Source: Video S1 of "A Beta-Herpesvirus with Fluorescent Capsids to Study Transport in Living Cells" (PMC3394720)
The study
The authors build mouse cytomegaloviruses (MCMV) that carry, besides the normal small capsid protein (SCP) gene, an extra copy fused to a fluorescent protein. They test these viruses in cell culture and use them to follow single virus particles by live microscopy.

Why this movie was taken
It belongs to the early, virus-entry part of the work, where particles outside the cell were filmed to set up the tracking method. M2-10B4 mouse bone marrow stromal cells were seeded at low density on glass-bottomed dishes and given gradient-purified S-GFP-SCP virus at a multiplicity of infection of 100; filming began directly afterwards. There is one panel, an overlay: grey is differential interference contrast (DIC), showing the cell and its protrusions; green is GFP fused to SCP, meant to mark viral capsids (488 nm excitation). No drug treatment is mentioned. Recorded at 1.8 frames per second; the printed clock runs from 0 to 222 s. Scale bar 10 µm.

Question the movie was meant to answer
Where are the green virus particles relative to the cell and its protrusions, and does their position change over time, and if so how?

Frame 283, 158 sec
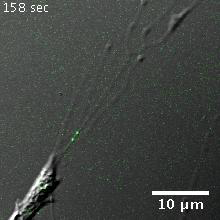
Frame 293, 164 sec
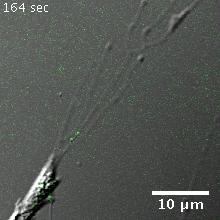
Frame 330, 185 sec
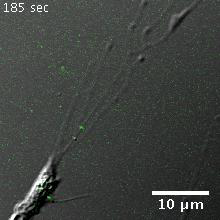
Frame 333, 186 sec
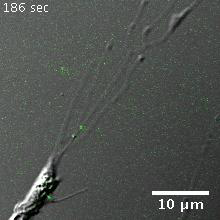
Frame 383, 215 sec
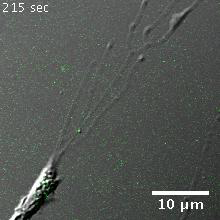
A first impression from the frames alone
A flank process sweeps through a large arc, tip first, and folds back along the body. The process points away from the body at 164 s, lies sideways by 181–185 s, curves toward the long processes at 186 s and lies along the body at 190–191 s. Together that is more than a quarter turn and perhaps close to a half turn. Its outer part leads and its base lags. Filopodial rotation is known in other cells, but a root-driven process should have a lagging tip, so passive bending in the medium is favoured; active bending along the shaft, or tilt through focus, remains possible. Such a process could sweep a volume of medium for virus, though no capture is seen.

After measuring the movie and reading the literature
A loose cell hair swings half a turn
In one cell, one thin 6-micrometre hair on the side of a shrinking flap of membrane swung through about half a turn in roughly 22 seconds, turning almost like a stiff rod, and came to lie along the cell; what drove it was not tested, and similar swings are known in other cells.

One fibre in one cell makes the swing; nothing here shows how common it is, and its cause could not be tested: the tip is out of frame beforehand, there is no cytoskeletal label or 3D view, and too few specks can be followed during the event.

What is seen is clear apart from a short gap. On the flank, a flap of membrane shrinks, and from about frame 190 a straight thin fibre runs from its tip to the lower picture edge. For about 60 s it stays within some 30 degrees of straight down, though not motionless. It begins to lean at 302-307, reaching -64 degrees. At 308-312 neither fit finds it; it can be followed by eye in 308, 309 and 311. From 314 a line fit finds it strongly, at -25 degrees, and follows it through horizontal at 327 to 41 degrees at 336 and 71 at 338-341, where it lies along the body. The whole turn is 160-170 degrees in 22 s, of which about 100 degrees is continuously measured. Mean tip speed is 0.7 um/s and length stays near 6 um.

The reader's argument for passive drift does not hold up. The shaft turns as a near-rigid rod in 13 of 13 frames from 318 to 330; the tip clearly leads in only 3 of the last 6. Specks show no mean flow before the swing, but flow during it remains open.

My preferred account, at even odds, is that a filopodium or retraction-fibre-like process exposed by the withdrawing flap was freed from a restraint and pivoted about its root. Confinement and pivot are measured; release and drive are inferred, and the slow drift during confinement counts against a firmly fixed tip. A rough estimate suggests that only about 9 kT of work was needed and that thermal swing of a free hinge would give about half the angle seen, so active pivoting, flow and thermal motion all remain possible.

The source paper shows the fibre unremarked in two panels of Fig. S3A and discusses only virus tracks in the passages read; Fig. 7 shows another experiment. The other two movies cannot test it. Base-pivoting arc sweeps near 1 um/s, with pauses, are already published for dendritic-cell filopodia, and filopodial rotation is widespread. This is one more example, in a stromal cell. No virus capture was seen. Interest is low.

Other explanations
(1) Sweep by flow, the reader's preference, 0.2. For: small late tip lead in 3 of 6 frames. Against: no consistent tip lead; no net speck motion before the swing (frames 182-300, 98 links, -0.34+/-0.43 and -0.21+/-0.48 px/frame; mean tip motion about 2.3). Flow during the swing is untested: 5 links at frames 314-342, at least one on the fibre itself. At 300-314 the mean is -2.6+/-1.4 and +0.97+/-1.44 px/frame (8 links), leftward, opposite to the fibre's initial move but too few to judge. (2) Active filopodial pivot without any release, 0.2. For: directional single arcs near 1.1 um/s in PMC3369929; the fibre drifted while 'confined'. Against: about 60 s without a large swing beforehand; tip rotation in PMC8960877 averages 0.4 deg/s against 7 here, though sweeping at 1.2 rad/s is cited there for macrophages. (3) Tilt through focus alone, 0.05: length steady at 318-336. Faintness near 308-317 could be DIC contrast loss near the shear axis (inference) or partial defocus; not separated. (4) A different fibre takes over in the 308-312 gap, or an artefact, 0.05: same root and eye-traceable in 308, 309, 311, but not confirmed by the fit.

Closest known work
Nearest, opened: PMC3369929: dendritic-cell filopodia, infected with HIV or not, pivot at the base in single arc sweeps with pauses, mean about 1.1 um/s, peaks above 6. Same: base pivot, arc, pauses, speed range. Differs: another cell type, sweeps often reverse, and the passages read do not describe a fibre exposed by flap withdrawal or folding onto the flank. What is left as new is only this single sequence in a stromal cell. PMC8960877 (opened): filopodia rotate, sweep and coil; mean 0.4 deg/s. PMC3791455 (opened in part): macrophage filopodia hook bacteria; no sweep passage found. Seen only as search results: PMC9018114 (HCMV virions along filopodia), PMC4167701 (filopodial adhesions and lamellipodial cycles).

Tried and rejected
Polar search and the first arc fit before frame 323 locked onto the cell body; discarded. The body-masked arc fit fails at 308-313; the independent line fit with fibre-free null fails at 308-312 too. Flow by specks: inadequate in the swing. A speck near the fibre at 308-313 was about 18 px away at 312; no collision shown, and none excluded at 313-314 where it is lost. A static small dot near the later tip path at 322-327 was not taken as capture. The green patch at the root (about frames 290-353) was not seen to travel along the fibre.

